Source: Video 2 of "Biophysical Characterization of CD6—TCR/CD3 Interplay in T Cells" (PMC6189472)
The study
The authors use human Jurkat T cells on antibody-presenting surfaces, including fluid supported lipid bilayers carrying anti-CD3 antibody, to study how the surface receptor CD6 and the TCR/CD3 complex behave while an immunological synapse forms.

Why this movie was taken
It tests the role of the actin cytoskeleton. Jurkat cells stably expressing CD6-GFP were pretreated for 15 min with 0.5 µM cytochalasin D, an inhibitor of actin polymerization, then seeded on the bilayer; live TIRF imaging of the cell-bilayer contact began about 20 min after seeding. Left panel: CD6-GFP. Middle panel, labelled TCR: ATTO647-labelled anti-CD3 in the bilayer, which marks TCR/CD3. Right panel: merge, CD6 green, TCR red, overlap yellow. The printed clock runs from 0 to 4 min (whole minutes; the text gives a 4.5 min imaging period). The white bar is probably 10 µm, as in the matching figure; the movie itself does not state it.

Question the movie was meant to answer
When actin polymerization is inhibited, how are the CD6 and TCR/CD3 signals distributed at the contact, do they overlap, and do they change position over time?

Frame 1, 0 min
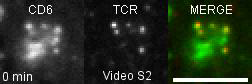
A Jurkat T cell is gripping a fluid lipid bilayer through its TCR/CD3 complexes, which bind mobile anti-CD3. Bound antibody gathers with its receptors, so bright anti-CD3 spots report TCR/CD3 clusters. CD6, a scavenger-receptor family glycoprotein with a long signalling tail, associates with TCR/CD3 and tunes its signalling. In untreated Jurkat cells on anti-CD3 bilayers, other work shows that TCR clusters are carried inward by retrograde actin flow [PMC2912367]. Cytochalasin D caps filament barbed ends and blocks polymerization, so this movie asks whether CD6 and TCR still cluster, overlap and move without that drive.

About 20 min after seeding, this cell has TCR clusters but no central accumulation: a few separate puncta lie along two sides of a contact only about 5 µm across (if the bar is 10 µm), suggesting poor spreading. CD6 is enriched at most of these puncta, so the overlap does not seem to need ongoing actin assembly. Most CD6, however, sits in a broad patch with almost no TCR, plus a smaller TCR-poor spot nearby. The one exception is a very faint anti-CD3 spot at the patch's inner end, either a tiny cluster or antibody stuck in the bilayer. The patch could be CD6-rich membrane, closer apposition to the bilayer, or CD6-GFP in vesicles just beneath the membrane; TIRF cannot separate these here. Movement cannot be judged from one frame.

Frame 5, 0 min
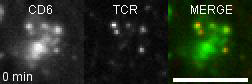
The TCR/CD3 clusters are staying put while the TCR-poor CD6 pool rearranges. In under a minute (the clock still reads 0), the bright anti-CD3 puncta hold their positions along the two sides of the contact, with no inward drift beyond frame-to-frame jitter. CD6 stays enriched at them, as expected if it is held in or near the TCR complexes. This fits the loss of actin flow as a transport drive, though the interval is too short to rule out slow movement.

The broad CD6 patch, by contrast, draws in from its outer end and concentrates nearer the contact centre, and the separate TCR-poor CD6 spot fades into a diffuse haze. No TCR cluster moves with either change, so this is not joint transport. Such quick reshaping argues against a fixed CD6 cluster. It probably reflects membrane moving closer to or farther from the bilayer, or CD6-carrying vesicles shifting beneath it, perhaps along microtubules, which cytochalasin does not target.

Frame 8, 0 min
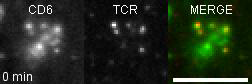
The TCR-poor CD6 pool keeps changing shape without travelling anywhere, while the receptor clusters stay fixed. The compact CD6 patch stretches back outward, then dims, leaving a small bright focus at its inner end and a diffuse region beside it. My earlier reading of it drawing in toward the centre therefore described a passing fluctuation, not lasting inward transport. A fainter CD6 band running from the patch toward the clusters on one side stands out more clearly, but no TCR signal of matching strength accompanies it.

The bright TCR/CD3 puncta keep their spacing, and CD6 remains enriched at them while the patch changes. The patch dims much more than these puncta, so bleaching alone is unlikely to explain it. This suggests two CD6 populations: one held at or near engaged TCR, and one in loosely attached, undulating membrane or in vesicles beneath it. Weakened cortical actin could probably make such membrane more mobile, but there is no untreated cell here for comparison.

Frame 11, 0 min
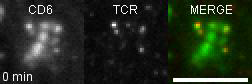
The TCR-poor CD6 pool reorganises again, this time into a narrow streak across the contact, while the TCR/CD3 clusters stay anchored. The dimmed patch and the inner part of the CD6 band brighten together and line up over about 4 µm (if the bar is 10 µm), ending near the weak TCR punctum between the two sides. Meanwhile the CD6 branch reaching toward the clusters on one side fades. CD6 near the weak punctum spreads toward its brighter neighbour, but TCR does not spread with it.

This recovery of signal strengthens the case against bleaching as the cause of the earlier dimming. It would fit a membrane fold settling closer to the bilayer along a line, or an elongated CD6-carrying compartment beneath it; the movie cannot decide between them. CD6 remains at the main TCR puncta, though more weakly at one, where TCR hardly changes. So far, CD6 outside the clusters rearranges without pulling engaged receptors along.

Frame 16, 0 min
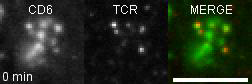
The CD6 pool outside the receptor clusters breaks up its streak and shifts outward again, while TCR/CD3 stays anchored. The streak's bright middle fades and its outer part broadens into a hazy patch. Its inner part becomes a compact focus, now separated from the patch by a dimmer gap. Spreading back and forth like this looks more like fluctuating membrane or vesicles than directed transport.

The clearer news is at one punctum on the contact's side: anti-CD3 brightens by about 40% late in the interval while CD6 weakens, and a TCR-poor CD6 spot sharpens nearby, inward of the contact edge. The brightening recovers an earlier dip and ends only about 10% above the level at the start of the movie, so it need not mean that the cluster has grown. CD6 leaving the cluster for the nearby spot is possible, but no transfer can be followed. CD6 stays strong at the neighbouring punctum on that side, so bleaching alone does not explain the difference. My "held" CD6 population therefore needs softening: CD6 is enriched at TCR clusters, but in a proportion that varies.

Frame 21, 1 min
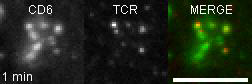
A TCR-poor CD6 focus now shifts sideways across the contact while the main TCR/CD3 puncta stay anchored. The focus at the inner end of the streak moves progressively by roughly 1 µm (if the bar is 10 µm), ending beside the smaller TCR punctum of the close pair. No TCR signal travels with it, and that punctum does not move to meet it. The steady direction suggests more than flicker, probably a CD6-carrying vesicle or tubule moving under the membrane, or a fold shifting its closest point of contact. Its arrival beside TCR need not mean that CD6 has bound there.

The outer CD6 patch condenses and brightens, then dims, leaving a narrower band with a bright inner part, so this pool still fluctuates. At the side punctum where anti-CD3 had brightened, the signal falls partway back without CD6 recovering, so that gain should not be read as lasting cluster growth.

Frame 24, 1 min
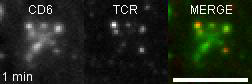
The CD6 pool outside the clusters spreads back into the contact centre, while TCR/CD3 stays anchored. The CD6 focus that had arrived beside the smaller TCR punctum of the close pair fades into a faint haze, edging only slightly nearer, and the anti-CD3 signal there hardly changes. Its arrival therefore did not leave a lasting bright CD6 focus or visibly recruit more receptor, though some CD6 still overlaps the punctum.

Two faint CD6 spots just inward of the opposite side also blur, as a diffuse CD6 bridge forms between them and the inner end of the band. The band's outer end dims while its inner focus stays bright. No comparable TCR signal fills the bridge. Membrane settling closer to the bilayer across the centre, or a CD6-carrying compartment flattening beneath it, would fit; lateral flow of CD6 cannot be traced. CD6 remains strong at two main TCR puncta and weak at the side one, so the uneven CD6-to-TCR proportion persists.

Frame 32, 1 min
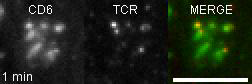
The CD6 pool outside the clusters first floods the contact centre, then breaks into separate patches, while one TCR/CD3 cluster loosens. The central bridge broadens into a haze and empties late in the interval. CD6 then concentrates beside the smaller TCR punctum of the close pair, in a short streak, and, abruptly, just inward of the side punctum. Anti-CD3 does not brighten at these places, so CD6 lies next to engaged receptor without recruiting more of it. Membrane lifting off centrally and settling elsewhere would fit, as would vesicles redistributing; flow between patches cannot be traced.

At the side punctum's neighbour, the single anti-CD3 spot dims and becomes an elongated pair, stretching outward by about half a micrometre (if the bar is 10 µm). CD6 stretches partly with it, leaving the outer part relatively TCR-rich. The cluster is probably splitting or loosening, so "anchored" was too strong for it, though nothing moves inward. The other main TCR puncta hold position.

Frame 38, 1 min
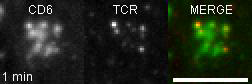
The loosened TCR/CD3 cluster sheds a smaller satellite that stays close and swings around it, the clearest movement of engaged receptor so far. The satellite first lies about 1 µm outward (if the bar is 10 µm), fades, then reappears progressively round the main spot until it points toward the side punctum, finally blurring into a short tail. CD6 extends outward and later toward the side punctum with it, though the satellite stays relatively TCR-rich. Some CD6 therefore probably moves with engaged TCR. Pivoting along the contact edge, rather than running inward, suggests a loosely tethered cluster or a swaying membrane projection, not centripetal actin transport. The main puncta hold position, and a separate, faint anti-CD3 spot becomes clearer between the parent and the weak punctum. This spot stays put while the satellite swings, so it is probably another small cluster rather than part of the moving one.

CD6 outside the clusters refills the centre late in the interval, linking the close pair to the streak and toward the weak punctum. CD6 inward of the side punctum repeatedly spreads outward and regathers. No comparable TCR gain accompanies either change, so fluctuating membrane or vesicles still fit.

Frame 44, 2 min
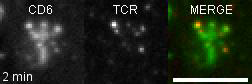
The loosened TCR/CD3 cluster keeps its satellite, which now swings round to the inward side. The satellite begins as a tail pointing toward the side punctum, then separates progressively into a distinct spot about 1 µm from its parent (if the bar is 10 µm), while the parent barely moves. My description of pivoting along the contact edge was therefore too narrow. Having rotated from outward to inward without travelling on toward the centre, the satellite still looks tethered, probably on swaying membrane, rather than carried by directed flow. Only faint CD6 reaches toward it.

CD6 outside the clusters keeps two diverging branches for most of the interval, then abruptly replaces them with one streak, about 2.5 µm long, running outward between their former positions. As the branch beside the side punctum vanishes, anti-CD3 there stays steady and only a weak CD6 spot remains. Such sudden replacement fits membrane lifting and resettling, or a CD6-carrying compartment shifting, better than gradual lateral flow. Engaged TCR does not follow it.

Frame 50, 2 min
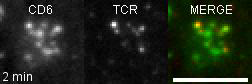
The CD6 pool outside the clusters swings from an outward streak to a bar, roughly 2 µm long (if the bar is 10 µm), that reaches the side TCR/CD3 punctum. The streak first shortens and tilts toward the punctum, touches it, withdraws, then reaches it again. Anti-CD3 there stays steady, so CD6 approaches engaged receptor without detectably recruiting more of it. The reversal fits a membrane fold rocking against the bilayer, or a flexible CD6-carrying tubule beneath it, better than steady transport.

Meanwhile, the hazy central CD6 condenses beside the close pair, then shifts about half a micrometre away from it, toward the weak punctum. A separate TCR-poor CD6 spot brightens progressively at the contact's outer flank and persists, so CD6 can concentrate without matching engaged TCR.

The loosened TCR/CD3 cluster's satellite stays beside its parent but becomes less distinct, while the small stationary TCR spot between the parent and the weak punctum brightens. CD6 at the parent later stretches partway toward the satellite. The gain at the stationary spot could be receptor added locally or membrane pressed closer. The other main puncta hold position, with no central accumulation.

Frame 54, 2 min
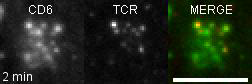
The CD6 pool outside the clusters lets go of the side TCR/CD3 punctum, but some CD6 stays behind with the receptor. The bar first bends into a V joining the central CD6 focus to the punctum, then regathers into a compact patch beside it. Late in the interval this gives way abruptly to a dimmer diagonal streak running outward from the central focus. A small CD6 spot remains on the punctum, where anti-CD3 is nearly steady. This supports a TCR-associated CD6 fraction distinct from the passing pool, even where CD6 is sparse.

Haze spreads around the persistent CD6 spot on the outer flank without matching TCR, probably membrane settling closer to the bilayer or vesicles gathering beneath it.

At the loosened cluster, CD6 draws back onto the parent, leaving two relatively TCR-rich spots beside it: the satellite about 1 µm inward (if the bar is 10 µm) and the small stationary cluster nearer the weak punctum. Both hold their places in this interval and neither travels toward the centre, so inward transport is still not evident.

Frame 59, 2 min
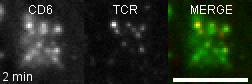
The loosened TCR/CD3 cluster redistributes receptor toward its satellite, while CD6 outside the clusters splits and regathers. The parent's anti-CD3 brightens briefly, then dims as the satellite separates inward again, becoming about as bright. CD6 stays mainly on the parent, leaving the satellite TCR-rich. Local exchange of engaged receptor is probable, but membrane tilt could also alter both signals. The small stationary TCR spot between parent and weak punctum stays visible beside the moving satellite, so the two are different clusters.

The central CD6 focus holds still as its outward streak detaches, condenses beside the side punctum, then shrinks. CD6 on that punctum strengthens while anti-CD3 weakens, so their ratio changes again. A new CD6 band links the outer flank to the central focus, and the CD6 patch beside the close pair shifts progressively to the weak punctum, without matching TCR gain. Membrane resettling or vesicle movement still fits.

The faint anti-CD3 spot at the central focus, present since the start, becomes clearer without CD6 rising with it. Its fixed place and its gain are more like a small TCR cluster than like stuck antibody. It was in place from the first frame, so it is not TCR being carried to the centre.

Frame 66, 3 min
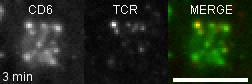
The loosened TCR/CD3 cluster's satellite swings quickly from the inward side toward the small stationary TCR spot between its parent and the weak punctum. It then lies against that spot, about 1 µm from the parent (if the bar is 10 µm), and in several frames the two cannot be separated. It has pivoted again without travelling toward the centre, which supports tethering over inward transport. The satellite remains TCR-rich. Hazy CD6 briefly bridges parent and weak punctum, but shows no lasting peak at the satellite.

CD6 outside the clusters first fills a bar reaching the side punctum, spreads into a band across to the outer flank, then breaks into patches and haze, leaving an outward streak. CD6 on the side punctum falls by about a third from its peak as the bar goes, while anti-CD3 there hardly changes. The passing CD6 had therefore added to the punctum without staying bound to all of its receptor, or the bar's membrane alone moved out of range.

The central CD6 focus stays put while its faint anti-CD3 falls back to about its starting level. The outer-flank CD6 spot dims and recovers. A faint anti-CD3 speck lies near it, but this has been there since the start with little change, so no new cluster has formed.

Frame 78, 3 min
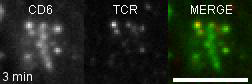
CD6 outside the clusters collapses from scattered patches into one line across the contact, while most TCR/CD3 clusters hold position. CD6 first brightens as a bar touching the side punctum and as a widening patch on the outer flank. Both pull back, CD6 builds up between the central focus and the weak punctum, and then a streak about 5.5 µm long (if the bar is 10 µm) joins these areas abruptly, without matching TCR. This suggests a membrane fold settling along a line, or a CD6-carrying tubule; smooth flow of CD6 would probably be more gradual.

After the bar withdraws, CD6 on the side punctum rises to a peak, then settles part of the way back, while anti-CD3 there falls by about a quarter late in the interval. Membrane lifting would dim both, so this cluster is probably losing antibody-bound receptor while CD6 stays or arrives. The source of the CD6 cannot be traced.

The loosened cluster's satellite swings to the outer side, past the small stationary TCR spot, which remains visible in its place. CD6 on the parent briefly stretches after the satellite. The satellite then returns fainter toward the stationary spot. It keeps a distance of about 1.2 µm from the parent throughout, which fits a tether of fixed length.

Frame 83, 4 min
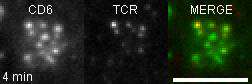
The CD6 pool outside the clusters breaks its line into separate patches, while the loosened TCR/CD3 cluster swings its satellite inward again. The line first bends, then parts below the central focus. Its outer portion splits, briefly arcs to the side punctum, and ends as a short outward streak. A compact CD6 focus remains between the weak punctum and the central focus, without matching TCR. Fragmentation would fit a membrane fold lifting in places, or a CD6-carrying tubule breaking up or leaving the TIRF layer.

The satellite brightens close to its parent on the inward side, then stays just under 1 µm away (if the bar is 10 µm). CD6 extends from the parent toward it, so the satellite is less CD6-poor than before. It returns to an earlier position, which supports tethering.

CD6 and anti-CD3 at the side punctum shift slightly inward together, perhaps 0.2 µm. This fits association, or shared membrane movement, but is too small to show centripetal transport. After about 4 min, TCR still shows no central accumulation.

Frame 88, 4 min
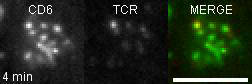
The CD6 pool outside the clusters scatters and regathers along an outward line, while the loosened TCR/CD3 cluster's satellite swings back toward the contact edge. CD6 first extends from the side punctum to the edge, where a TCR-poor spot persists. The outward patch then dissolves into haze, and a streak nearly 3 µm long (if the bar is 10 µm) appears within that haze in the last frame, running from the central focus past the side punctum. The focus near the weak punctum blurs and re-forms almost in place. The focal plane shifts in that last frame, sharpening all the CD6 spots, so the sudden crispness of streak and focus is probably not all membrane movement.

CD6 briefly stretches toward the satellite, then withdraws as the satellite pivots outward, TCR-rich again; tethering still fits. Anti-CD3 softens in the last frame at every cluster, and also at a fixed antibody speck outside the contact, without losing total signal. This is loss of far-red focus, not receptor loss.

Across the movie so far, CD6 stays enriched at most TCR clusters and clusters persist without centralizing, consistent with lost actin-driven transport, though no untreated cell is shown.

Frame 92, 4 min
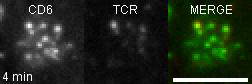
The CD6 pool outside the clusters drops its outward streak and regathers beside the side TCR/CD3 punctum, while two compact CD6 foci stay put. The streak becomes an arc condensed against the punctum, then broadens into a patch nearly 2 µm across (if the bar is 10 µm). A band from the outer-flank spot brightens, spreads, then fades. Because the central focus and the one near the weak punctum outlast this turnover almost unmoved, they are probably tethered or steadily apposed membrane, distinct from the fluctuating folds or vesicles around them. The central one sits at the faint stationary anti-CD3 spot, so engaged TCR may anchor it; the other has no matching TCR.

At the loosened cluster, the satellite seems to swing inward, outward and inward again, so its pivoting is quicker than single positions suggested. CD6 stretches clearly toward it on the first inward swing and faintly on the second, which fits shared, swaying membrane. Anti-CD3 remains out of focus everywhere, so its dimming says nothing about receptor number. The other main clusters remain peripheral.

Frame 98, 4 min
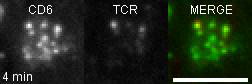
The CD6 pool outside the clusters pulls away from the side TCR/CD3 punctum again, leaving a small CD6 remnant there. The broad patch first condenses onto the punctum, then stretches into an arc back toward the central focus. It then abruptly becomes an outward streak, which blurs into haze. A fold lifting at one end, or a CD6-carrying tubule swinging free, would fit. Anti-CD3 is still out of focus across the whole contact, so whether receptor at the punctum changed cannot be judged. The central focus and the one near the weak punctum again barely move, which supports their being tethered.

On the outer flank, a hazy CD6 patch draws inward along the contact edge and merges with the persistent spot, without matching TCR.

At the loosened cluster, the satellite tilts outward and returns inward as a short tail, and CD6 ends clearly stretched along that tail. The parent's anti-CD3 dips and recovers, but blurred signal from the satellite overlaps it, so this does not separate membrane swaying from receptor change. The main clusters still have not centralized.

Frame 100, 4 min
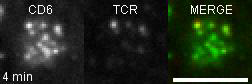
The CD6 pool outside the clusters reconnects with the side TCR/CD3 punctum. Its hazy outward patch condenses against the punctum and joins the central CD6 focus through a band. The patch then shifts a little over half a micrometre away (if the bar is 10 µm), still linked to both. A fold settling along a new line, or a CD6-carrying tubule swinging back, would fit. The two compact CD6 foci again stay almost still, while CD6 on the outer flank spreads into haze.

Faint anti-CD3 near the punctum looks more compact, but the far-red signal is still out of focus, so this does not show receptor gathering. At the weak punctum CD6 hardly changes, and its slightly clearer anti-CD3 has the same limit. The loosened cluster's tail tilts outward, still attached, with CD6 along it. The main TCR clusters finish peripheral and mostly CD6-enriched, consistent with clustering and overlap persisting without actin-driven centralization.

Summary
T cells grip anti-CD3 on the bilayer through TCR/CD3, and engaged receptors cluster. In untreated cells, other work shows that actin flow then carries clusters inward [PMC2912367], with dynein on microtubules finishing the journey [PMC4923147]. Here, about 20 min after seeding with actin polymerization inhibited, one Jurkat cell holds a few separate TCR clusters around a small contact (about 5 µm across if the bar is 10 µm), and they remain peripheral from 0 to 4 min. CD6 is enriched at most of them, in varying proportion. Two fainter anti-CD3 spots, one near the contact middle and one beside the weak punctum, also stay fixed. One cluster loosens at 1 min into a parent and a satellite, which swings back and forth through more than half a circle at about 1 µm from the parent, without travelling to the centre. A second, TCR-poor CD6 pool reorganises continually: a broad patch at 0 min, a band by 1 min, a bar reaching the side cluster at 2 min, a line across the contact at 3 min, and scattered patches at 4 min. It is probably fluctuating membrane or CD6-carrying vesicles or tubules beneath it. Late in the 4 min period the anti-CD3 signal goes out of focus, so receptor amounts cannot be read after that.

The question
The movie answers it partly. For this cell, distribution and overlap are clear: TCR/CD3 forms separate peripheral clusters, most overlapping CD6 (0, 1, 2, 3 and 4 min frames), while much CD6 lies outside them with little TCR. Movement differs between the two: the main clusters shift by no more than about 0.2 µm and none centralizes, the loosened cluster sways locally (1 to 4 min), and the TCR-poor CD6 changes place repeatedly (compare 0, 2 and 3 min). In the paper's companion movie, a cell that is probably untreated spreads to about 15 µm (if its bar is also 10 µm) and gathers TCR and CD6 into one shared central cluster by 3 min. The contrast fits lost actin-driven spreading and transport. However, this is one treated cell filmed 20 min after seeding, against one cell filmed from landing, so it cannot prove that cytochalasin D caused the difference or show whether clusters formed without actin. Other work finds TCR clustering itself relatively independent of F-actin [PMC4923147].

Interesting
1. The TCR-poor CD6 pool rearranges abruptly, yet two compact foci become nearly stationary by 4 min. The central one sits at a faint anti-CD3 spot present since 0 min; the other has no matching TCR. This could mean folds or tubules swinging around fixed attachments, some of them engaged TCR. The motion is certain, its nature is not. Test: image CD6-GFP with a membrane dye, by TIRF and interference reflection, with and without nocodazole.

2. The side cluster loses about 60% of its anti-CD3 between 0 and 4 min, before focus is lost, while its CD6 ends brighter than at 1 min. The brightest cluster loses under 10% and fixed antibody specks about 20%, so bleaching alone is unlikely, and membrane lifting should have dimmed CD6 too. Receptor or antibody may be leaving while CD6 stays or arrives. I am confident of the change and unsure of its cause. Test: label TCR independently and photobleach CD6 and anti-CD3 to measure exchange.

3. The satellite pivots around its parent at a nearly constant distance, passing a small cluster that does not move, with CD6 sometimes stretching along. Engaged TCR may sit at the end of a swaying membrane projection tethered at the parent. I am fairly confident of the pivoting, less of the tether. Test: track satellites in many cells with a membrane marker, with and without cytochalasin D.

